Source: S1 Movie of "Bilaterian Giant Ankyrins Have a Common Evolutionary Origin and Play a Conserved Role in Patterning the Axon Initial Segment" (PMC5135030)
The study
The authors compare ankyrin genes across animals and, in a Drosophila sensory neuron (ddaE, a multipolar dendritic arborization neuron of the larval body wall), test how plasma membrane proteins move and distribute near the cell body.

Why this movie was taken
It is a fluorescence recovery after photobleaching (FRAP) experiment in a whole living larva, with no mutation or RNAi stated (FRAP larvae were generally 3 days old). 221-Gal4 drives mCD8-GFP, a diffusible membrane marker, in class I neurons including ddaE; the main text says mCD8-RFP for this experiment, but the caption says GFP. In the cell body the marker labels ER and plasma membrane; in the axon it is mainly plasma membrane, with occasional moving vesicles. Single grey-scale confocal panel: dendrite pointing up, axon below the cell body. The bases of both were bleached simultaneously; the two yellow circles presumably mark the bleached areas. The first frame is labelled "Pre-bleach"; the printed clock ends at 168.75 s (77 frames). No scale bar.

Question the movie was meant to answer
How does fluorescence in each bleached area change over time, and how do the two areas compare?

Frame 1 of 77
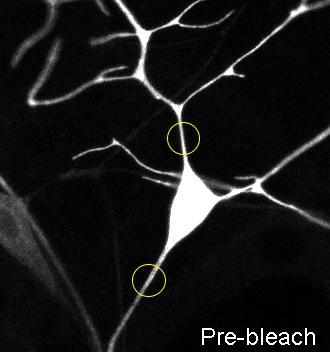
The ddaE neuron sits in the larval body wall with its membranes intact and labelled throughout, so this frame is the steady-state baseline. Its cell body sends out several branching sensory dendrites, which in life detect deformation of the body wall, and a single unbranched axon that carries the signal toward the central nervous system. mCD8-GFP, a transmembrane protein with no known partners in the fly neuron, is made in the cell body, delivered to the surface and then free to drift in the plane of the membrane.

The marker runs unbroken through both circled segments. The axon base looks dimmer along its centre but also broader, and summed across its width it carries about as much signal as the dendrite base; beyond its circle the axon carries only about half as much. The two bleached segments therefore start from similar totals. The cell body is saturated, consistent with its ER plus surface pool, so its true level cannot be read.

Bleaching will destroy fluorescence without removing the protein, so any recovery must come from unbleached mCD8-GFP moving in from the cell body or the more distal process, by diffusion or on vesicles. In vertebrate neurons, an ankyrin-organised axon initial segment slows such membrane diffusion; the paired bleach asks whether this fly axon base differs from a dendrite base.

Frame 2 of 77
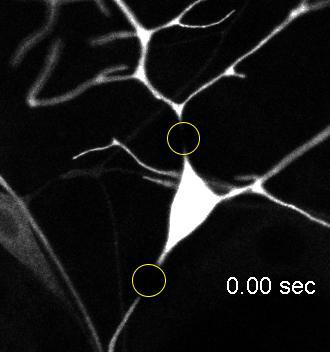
The neuron now has two stretches of membrane, one in the dendrite base and one in the axon base, where mCD8-GFP is probably still present but no longer fluoresces. Both circled segments have fallen almost to background at 0.00 s, while the processes on either side stay labelled and in place. There is no swelling, beading or retraction, so the gaps most likely reflect bleached fluorophore rather than severed neurites.

Each gap starts with a steep difference in fluorescent marker at both ends. Unbleached mCD8-GFP should wander in while bleached copies wander out. The signal fades gradually just outside the circles, which could be exchange already under way during the bleach or simply spread of the laser.

The supplies are not identical: the dendrite gap lies between the bright cell body and a bright branch point, whereas the axon gap has only dim axon on its far side. Recovery is therefore best judged against each segment's own pre-bleach level. Some side branches blur or sharpen through a slight focus shift, not redistribution of marker.

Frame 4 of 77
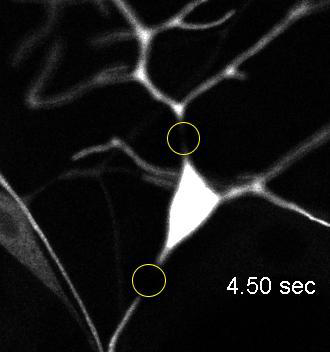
Mixing of bright and bleached mCD8-GFP has barely begun. By 4.50 s the dendrite base carries at most a faint trace of signal along its path through the circle, while the axon base still looks empty. The trace would fit unbleached marker entering from the cell body and the branch point, but it is too weak to count yet as faster recovery in the dendrite. A slow start is expected if lateral diffusion dominates: membrane proteins in other cells typically move only a micrometre or so in a few seconds, and the middle of a gap fills last.

The dendrites outside the circles have not lost marker. They blur and dim together at 4.50 s while the neighbouring axon sharpens, so the living larva has probably shifted in depth. This shift would lower the dendrite reading more than the axon's, whose distal stretch stays fairly sharp, so the axon's darkness is not simply defocus.

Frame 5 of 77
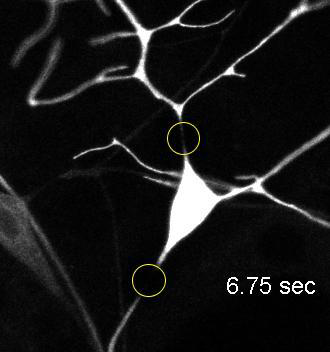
Bright mCD8-GFP is probably now seeping into the dendrite base: at 6.75 s a thin, faint line of labelled membrane spans its circle, strongest toward the branch point and the cell body, while the axon base still shows no clear signal. Signal that is strongest at the two ends is what lateral diffusion from both sides would give, and no moving vesicle is visible. The clearer line since 4.50 s is mostly optical, because the total signal has hardly changed, at about 7% of its pre-bleach level. Dendrites far from the bleach sharpened in the same 2.25 s, too fast and too widespread for marker transport, which supports the earlier reading of a depth shift in the living larva.

The axon on either side of its gap remains labelled, so bright marker is available at both edges but has not visibly filled the middle. The two bases began with similar total signal, so an equal fractional gain should already be just detectable in the axon. Its darkness is the first sign of slower entry there, though a restriction on diffusion and a weaker distal supply remain possible causes.

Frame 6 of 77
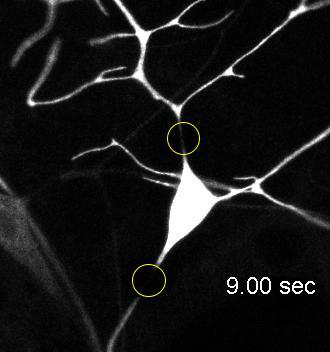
The dendrite base still holds its thin trace of fluorescent mCD8-GFP at 9.00 s, about 8% of its pre-bleach signal and little changed in 2.25 s, while the axon base remains dark at about 1% or less. The trace has now lasted through several frames while the focus kept changing, so it is more likely real signal in the membrane than flicker. Summed across the process, so that blur matters less, the dendrite signal has risen from almost nothing at 0.00 s. Entry of unbleached marker therefore explains it better than a remnant that escaped the bleach.

The side dendrites sharpen in some places and blur in others, and the arbor shifts slightly, which fits small movements of the living body wall rather than redistribution of marker. The axon stays labelled on both sides of its gap, and no labelled vesicle is seen crossing it. The axon is already behind the dendrite, but too little time has passed to tell a slow start from a diffusion barrier.

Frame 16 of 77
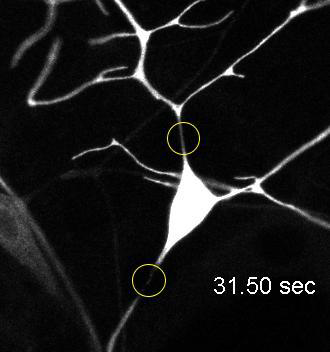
Unbleached mCD8-GFP is now clearly moving into the dendrite base. By 31.50 s its faint trace has become a continuous line through the circle, at about a quarter of its pre-bleach signal, up from about 8% at 9.00 s. This gradual gain, with side dendrites little changed, favours marker entry over focus drift. Lateral diffusion from the cell body and the branch point is the likely main route.

The axon base also shows its first signal, later and weaker, at about 7% of its own pre-bleach level. Part of it travels: a faint bright spot appears just inside the cell-body edge of the circle at about 25 s and moves outward, reaching the middle by 31.50 s. The surrounding axon and the focus stay steady meanwhile, so this is probably a labelled vesicle being carried away from the cell body rather than membrane coming into focus. A dim, diffuse extension from the cell body accompanies it, while the distal edge has hardly advanced.

Marker therefore enters the axon too, arguing against a complete block. Since both bases began with similar total signal, the axon lags clearly in fractional recovery as well.

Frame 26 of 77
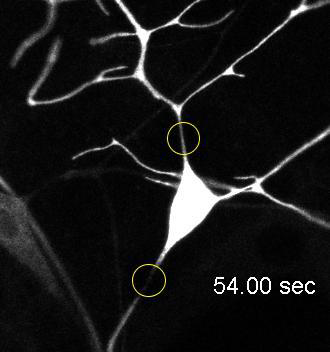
The dendrite base keeps refilling with unbleached mCD8-GFP. By 54.00 s its line through the circle is unbroken and carries nearly 40% of its pre-bleach signal, up from about a quarter at 31.50 s, yet it is still well below the dendrite on either side. The gain is a little smaller than over the previous 22.5 s. Slowing is expected as the marker gradient flattens during diffusion, although bleaching by the repeated imaging could also hold the signal down.

The axon base has gained almost nothing, staying near 7–8% of its own pre-bleach signal. The moving spot continues outward, is near the distal side of the circle by 38.25 s and is then lost, having covered about two fifths of the circle's width in some 13 s. That is probably a labelled vesicle in outward transport. It passes without visibly leaving brighter membrane behind, so such carriers add little to refilling here.

The distal axon stays labelled up to its edge of the gap, with no clear inward advance. The axon thus lags even relative to its own starting level, as slower lateral movement of membrane protein would predict.

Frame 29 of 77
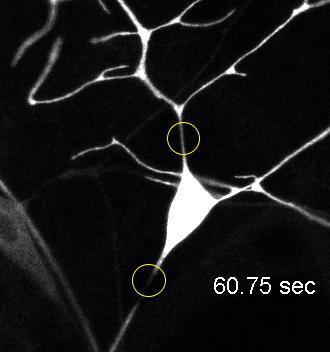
The neuron shows no clear further exchange of bleached for bright mCD8-GFP over these 6.75 s. The dendrite base keeps its thin, continuous line of labelled membrane at about the same strength, still dimmer than the branch point and cell body on either side. That fits the slow phase of refilling described earlier, in which each few seconds adds too little marker to see.

The axon appears to gain at 60.75 s, when the dim stretch next to the cell body reaches a little further into its circle. This comes within a single 2.25 s step, while the cell body outline shifts, the distal axon straightens and moves sideways, and part of the membrane beside a dendrite base changes brightness. A small movement or tilt of the living body wall therefore probably explains much of it, though slow entry from the cell body may contribute. The distal axon shows no inward advance, and no vesicle is seen carrying marker across the gap.

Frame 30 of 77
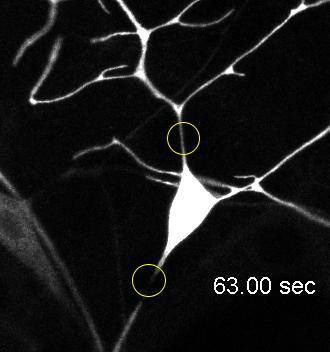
The larval body wall moves in this 2.25 s step, and no new exchange of marker can be seen. The distal axon and the dim, unidentified labelled tissue beside it shift together toward the cell body's side, while the upper dendrites barely move, so the tissue is deforming unevenly rather than sliding as a block. A small muscle contraction in the living larva is a likely cause, though no contraction is seen directly.

The axon's apparent gain at 60.75 s does not hold: the faint membrane inside its circle is weaker again at 63.00 s, and the distal axon dims too. This strengthens the view that movement through the focal plane produced most of that gain, since diffusing mCD8-GFP would not enter and leave so quickly. The circle also stays fixed while the axon shifts, so single axon readings are unreliable.

The dendrite base keeps its thin, continuous line at about the same strength.

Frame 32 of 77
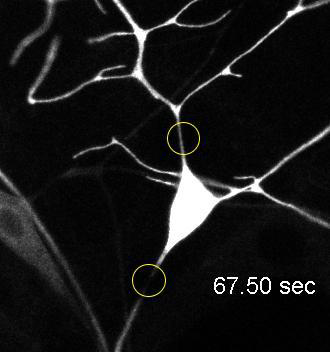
The larval body wall keeps deforming around the neuron, and this outweighs any exchange of marker over these 4.5 s. The cell body stays almost still, but the upper dendrites swing one way while the near part of the distal axon starts back toward its earlier path; its far end stays displaced. Most of the dendrites' swing falls in the last 2.25 s. The dendrite base tilts with its branch point but remains continuous. This looks like local shear or rotation of living tissue, probably from muscle activity, rather than growth or retraction of neurites.

The distal axon becomes slightly clearer near the far edge of its circle, but no signal above the faint background can be followed inward from it, so there is no evidence of entry from that side. The nearby dendrite tips and axon sharpened in the same step, which points to a better focal position. The middle of the axon gap stays very dim. The dendrite base holds its thin line of mCD8-GFP without a clear gain.

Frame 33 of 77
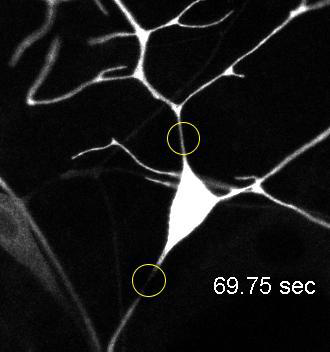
The larval body wall springs back in this 2.25 s step, and the neuron is carried with it. The distal axon moves away from the cell body's flank and lands on the path it held before the disturbance began near 60 s. The upper dendrites also swing back close to their earlier positions, while the cell body barely moves. The deformation was therefore a transient shear that relaxed within about 10 s, as a small muscle contraction and relaxation would probably produce. The neurites bent and followed without breaking, as would be expected of processes attached to compliant, elastic tissue.

A very faint line of axonal membrane now crosses the middle of its circle, roughly joining the cell-body stub to the distal axon. Some mCD8-GFP is probably present there, but the axon's total is no higher than before the movement, at about 7% of its pre-bleach level, so this frame shows no new entry. The dendrite base keeps its brighter, continuous line at about 42% of its starting signal, slightly more than before the tissue moved.

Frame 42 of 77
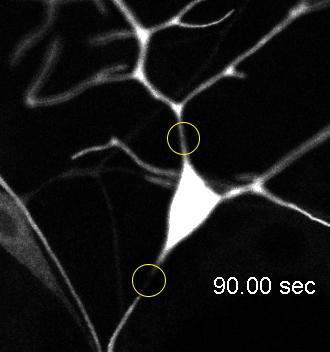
The dendrite base goes on refilling slowly while the axon base does not. Over these 20 s the body wall settles until 87.75 s, and the dendrites and axon hold their positions. In that calm stretch the dendrite's thin, continuous line of mCD8-GFP rises from about 42% to about half of its pre-bleach signal. The rise is too gradual to see between neighbouring frames, and a slight softening of focus may account for part of it. The axon's total stays near 6–8% of its own starting level.

At 90.00 s the larva probably shifts in depth again. Within 2.25 s the upper dendrites and the line through the dendrite base blur, while the distal axon and one side dendrite's outer part sharpen, which is too sudden and mixed for marker transport. It also shows that these neurites lie at different depths.

The sharper distal axon still ends near the far edge of its gap, so nothing shows marker entering from that side. The faint line across the axon gap stays near the detection limit, and the stub beside the cell body is blurred, so this frame alone is not evidence of lost marker or a barrier.

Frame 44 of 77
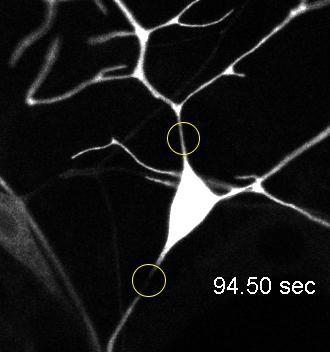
The larva's body wall drifts back in depth over these 4.5 s, reversing the shift at 90.00 s, and no new exchange of mCD8-GFP can be separated from that movement. The upper dendrites and the fine branches beside the cell body sharpen in two steps, while the distal axon, the outer part of one side dendrite and the unidentified process beside the dim tissue soften. The neurites hardly move sideways, so this is mainly motion through the focal plane.

The dendrite base regains its thin, continuous line, still dimmer than the branch point, so its blurring at 90.00 s was not loss of marker.

The axon stub is sharp again too, and its signal tapers from the cell body into the near part of its circle, leaving the middle almost dark. Slow diffusion from the cell body would give such a gradient, but so could an axon sloping out of focus. The softer distal axon cannot show whether marker enters from that side.

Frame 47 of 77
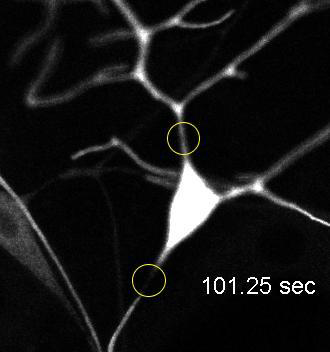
The body wall holds steady until 99.00 s, then shifts in depth within one 2.25 s step. Dendrites around the cell body blur, while the distal axon, the outer part of one side dendrite and the process beside the dim tissue sharpen. This is the same pattern as at 90.00 s, so the larva has probably returned to a similar position, perhaps through another bout of muscle activity.

The dendrite base keeps its thin line of mCD8-GFP, at about half of its pre-bleach signal, without clear gain up to 99.00 s; its softening afterwards is shared by unbleached dendrites and does not mean lost marker.

The axon stub and the distal axon are sharp at different depths, so the axon probably slopes through its gap. The middle stays very dim in both positions, which makes defocus alone a less likely explanation: that membrane probably still holds little fluorescent marker, about 6% of its own starting level. Since the dendrite has regained about half of a similar starting total, a slower supply of membrane protein to the axon base is the better reading, whatever its cause.

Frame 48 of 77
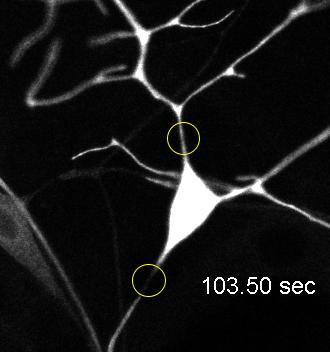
The larval body wall returns in depth within 2.25 s, undoing most of the shift at 101.25 s, and no new exchange of mCD8-GFP can be separated from it. The unbleached dendrites around the cell body sharpen and brighten together, while the distal axon and the process beside the dim tissue soften, with almost no sideways movement. This second brief out-and-back shift, after the one at 90.00 s, suggests that the tissue springs back to a resting position. Small muscle twitches are a probable cause, but pressure changes in the body fluid could do the same.

The dendrite base sharpens with its neighbours and keeps a continuous line still dimmer than the branch point, so its marker remains only partly restored.

The axon stub sharpens too, yet only a very faint trace continues through its circle. Fluorescent marker there is still sparse, with no clear gain from either end.

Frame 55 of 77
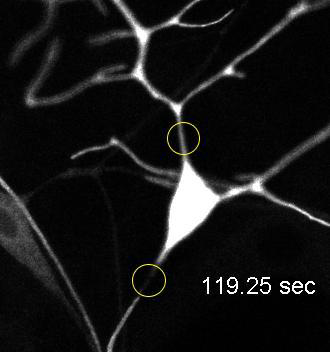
The larval body wall swings slowly through depth here, and net exchange of mCD8-GFP cannot be separated from it. Until about 110 s the fine dendrites beside the cell body sharpen while the distal axon softens; this then reverses, and by 119.25 s those dendrites are blurred and the distal axon is sharp again. The swing takes several frames, unlike the single-step shifts before, and passes the 103.50 s position in both directions. This weakens my earlier idea of tissue springing back to one resting position; slow muscle tone or body-fluid pressure could move it this way.

The dendrite base stays continuous at more than half of its pre-bleach signal, and its softening follows its unbleached neighbours, so it is probably not marker loss. A slightly brighter patch seems to slip from near its middle toward the cell body between 103.50 and about 112 s. That could be a labelled vesicle, but changing focus makes it uncertain.

In the axon a small bright spot stands near the cell-body edge of the circle around 110 s and then fades; its travel cannot be followed, so it may be another carrier or membrane coming into focus. The middle of the gap stays very dim throughout the swing, so fluorescent marker there is probably still sparse.

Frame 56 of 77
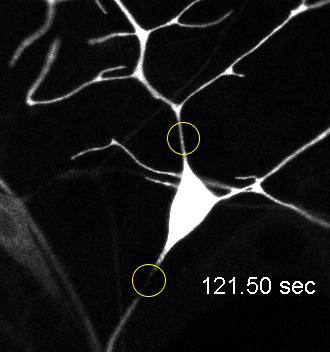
The body wall jumps back in depth within this one 2.25 s step, and no new exchange of mCD8-GFP can be separated from that movement. Unbleached dendrites above and beside the cell body sharpen together, while the distal axon, the process beside the dim tissue and the outer part of one side dendrite soften. The neurites barely move sideways. The slow swing up to 119.25 s thus ends in a fast return, so the larva moves at more than one speed; a brief muscle twitch is a probable cause here.

The side dendrite beside the cell body now resolves into closely apposed strands around a small gap. Focus reveals this arrangement; the strands have not just separated.

The dendrite base sharpens into a thin, continuous line, still dimmer than its branch point, so its refilling remains partial. The axon stub also sharpens and tapers into the near edge of its circle, but the middle stays almost dark, consistent with sparse fluorescent marker there.

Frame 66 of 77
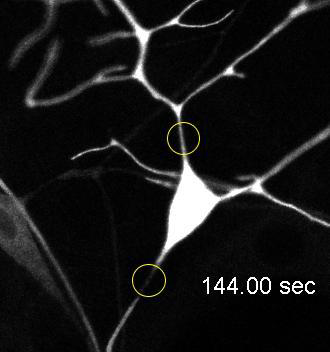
The larva again carries the neuron through depth, and refilling remains too slow to separate clearly from that movement. The body wall is nearly still until 128.25 s and shifts slightly by 132.75 s. By 137.25 s it has swung back past its starting depth, and it then moves the other way by 144.00 s. The final shift blurs the outer upper dendrites and sharpens the distal axon, with little sideways movement, so it is probably the same kind of muscle- or fluid-driven motion as before.

The dendrite base stays continuous and looks slightly more even at 144.00 s, although many unbleached dendrites are blurred. A little more mCD8-GFP may have diffused in, but focus could also explain this. The axon shows a faint trace along its path through the circle, still far dimmer than the now-sharp distal axon and only about a tenth of its own starting level, so fluorescent marker there remains sparse.

The dim tissue beside the axon again resolves around a darker oval, probably a nucleus that excludes the signal. It may therefore be a weakly labelled neighbouring cell, though its identity is unknown.

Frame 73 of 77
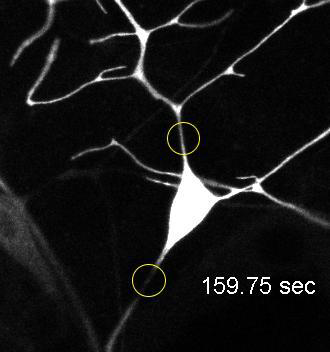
The larva's body wall carries the neuron back through depth, first slowly and then in one quick step, and no new exchange of mCD8-GFP stands out from that movement. Until 157.50 s the strands of the side dendrite beside the cell body separate only gradually from blur. By 159.75 s they and the upper dendrites are sharp, while the distal axon, the outer part of one side dendrite and the weakly labelled neighbouring cell soften. A slow change in muscle tone or body-fluid pressure, ended by a brief twitch, would fit.

The dendrite base keeps its continuous line through the whole swing, still dimmer than the branch point. At 159.75 s it carries just over half of its pre-bleach signal, about the same as in the similarly sharp view at 121.50 s, so refilling is real but has nearly levelled off and the possible extra gain at 144.00 s has not grown.

The axon keeps a faint trace that fades from the cell-body side into its circle, at roughly a tenth of its own starting signal. That fits slow entry from the cell body, although a sloping axon would also give such a taper. Its fractional recovery is therefore several times smaller than the dendrite's.

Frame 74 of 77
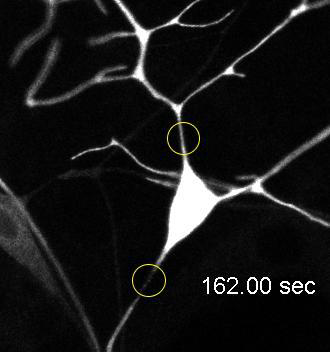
The larval body wall shifts back through depth within 2.25 s, and no new exchange of mCD8-GFP can be separated from that movement. The side dendrite's two daughter branches respond oppositely, one blurring as the other sharpens, so they lie at different depths. The outer upper dendrites blur too, while the distal axon and the weakly labelled neighbouring cell sharpen, with hardly any sideways movement. The quick step at 159.75 s was thus a brief excursion rather than the end of the swing; a muscle twitch and its relaxation would probably do this.

The dendrite base stays continuous at about the same strength, still dimmer than its branch point, so its partial refilling holds.

The axon shows a faint, uneven trace through its circle toward the now-sharp distal axon. Some fluorescent marker is probably there, but it remains sparse even with the distal axon in focus, and similar traces have come and gone with depth, so this is not evidence of new entry.

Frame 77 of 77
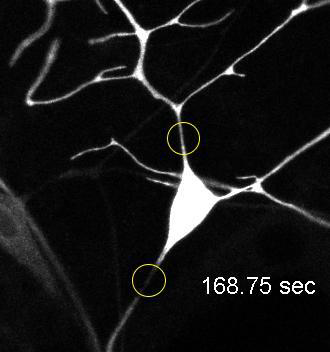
The neuron ends the movie with its dendrite base refilled to rather more than half of its pre-bleach signal and its axon base to only about a tenth, and no new exchange is visible in these 6.75 s. The body wall first moves further through depth, so the upper dendrites and the side dendrite's strands blur through 166.50 s. It then returns in one 2.25 s step that sharpens them and softens the distal axon, again probably a brief muscle twitch or relaxation.

The dendrite base keeps its continuous line, still dimmer than the branch point, which fits diffusion of unbleached marker from both ends. The axon's trace fades from the cell-body side into its circle. The vesicle-like spot that moved outward through this gap earlier left no lasting gain, so slow lateral entry probably supplies most of what is there.

The dendrite thus recovered more both in absolute signal and relative to its own starting level. This is what an ankyrin-dependent or other diffusion restriction at the axon base would predict, but the weaker distal supply, differences in internal membrane and moving focus could contribute. One unperturbed neuron cannot identify the cause.

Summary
The ddaE neuron makes mCD8-GFP in its cell body, and the marker then drifts along the membranes of its dendrites and axon. Before bleaching, marker ran unbroken through both bases; the axon base looked dimmer along its centre but was broader, so the two carried similar totals. At 0.00 s both segments were almost dark while their flanks stayed labelled and intact, so the membrane was probably unbroken and its marker bleached.

The dendrite base then exchanged bleached for bright marker steadily: about 8% of its starting signal at 9 s, 25% at 31.50 s, nearly 40% at 54 s and about half by 90 s, after which it nearly levelled off. The axon base reached about 7% by 31.50 s and only about a tenth by the end. Between about 25 and 38 s a vesicle-like bright spot moved outward through the axon gap without leaving a lasting gain, so lateral diffusion is the likely main route of refilling. The living body wall shifted in depth in the first seconds and repeatedly after about 60 s, including a brief shear that sprang back by 69.75 s, probably through muscle activity or body-fluid pressure.

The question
The movie answers this for one neuron. Both areas lose nearly all signal at 0.00 s (frame 2). The dendrite base recovers gradually, with a time constant of roughly a minute, to somewhat more than half of its pre-bleach signal (frames 16, 26, 42 and 77). The axon base recovers several times less, about a tenth of its own pre-bleach signal (frames 16, 47 and 77), and its middle stays very dim even with the distal axon in focus (frame 55).

This supports slower membrane-protein movement in the axon base, but does not show why. The axon has a dimmer distal supply and slopes through a moving focal plane; near-saturation of the dendrite before bleaching and the display's black level could exaggerate the ratio somewhat. A cause such as an ankyrin needs measured curves from many neurons, with and without it.

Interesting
1. A bright spot entered the axon gap from the cell-body side and crossed about two fifths of the circle's width in some 13 s, yet the axon hardly refilled. Outward vesicle transport may therefore continue while lateral diffusion is restricted. In vertebrate neurons, GABA-A receptors also diffuse more slowly in the axon initial segment than in dendrites (PMC4051194). Confidence is fairly high for the movement, moderate for its being a vesicle. Faster imaging of a labelled vesicle cargo during the same bleach, with and without the axonal ankyrin, would test it.

2. The dendrite's larger gain may include marker moving through ER continuous with the cell body, whereas axonal marker is mainly at the surface. The two segments would then report different membranes. This is a guess. A surface-only pH-sensitive tag and a separate ER marker, each bleached in the same way, would test it.

3. The body wall deforms unevenly: around 61–68 s the upper dendrites and distal axon moved while the cell body stayed nearly still, and both were back by 69.75 s. In crawling larvae ddaE dendrites fold and calcium rises as the segment contracts (PMC6624193), so even such small strains might activate ddaE. The movement is clear; its cause and effect on firing are unknown. Simultaneous calcium and muscle imaging, with and without muscle paralysis, would test this.

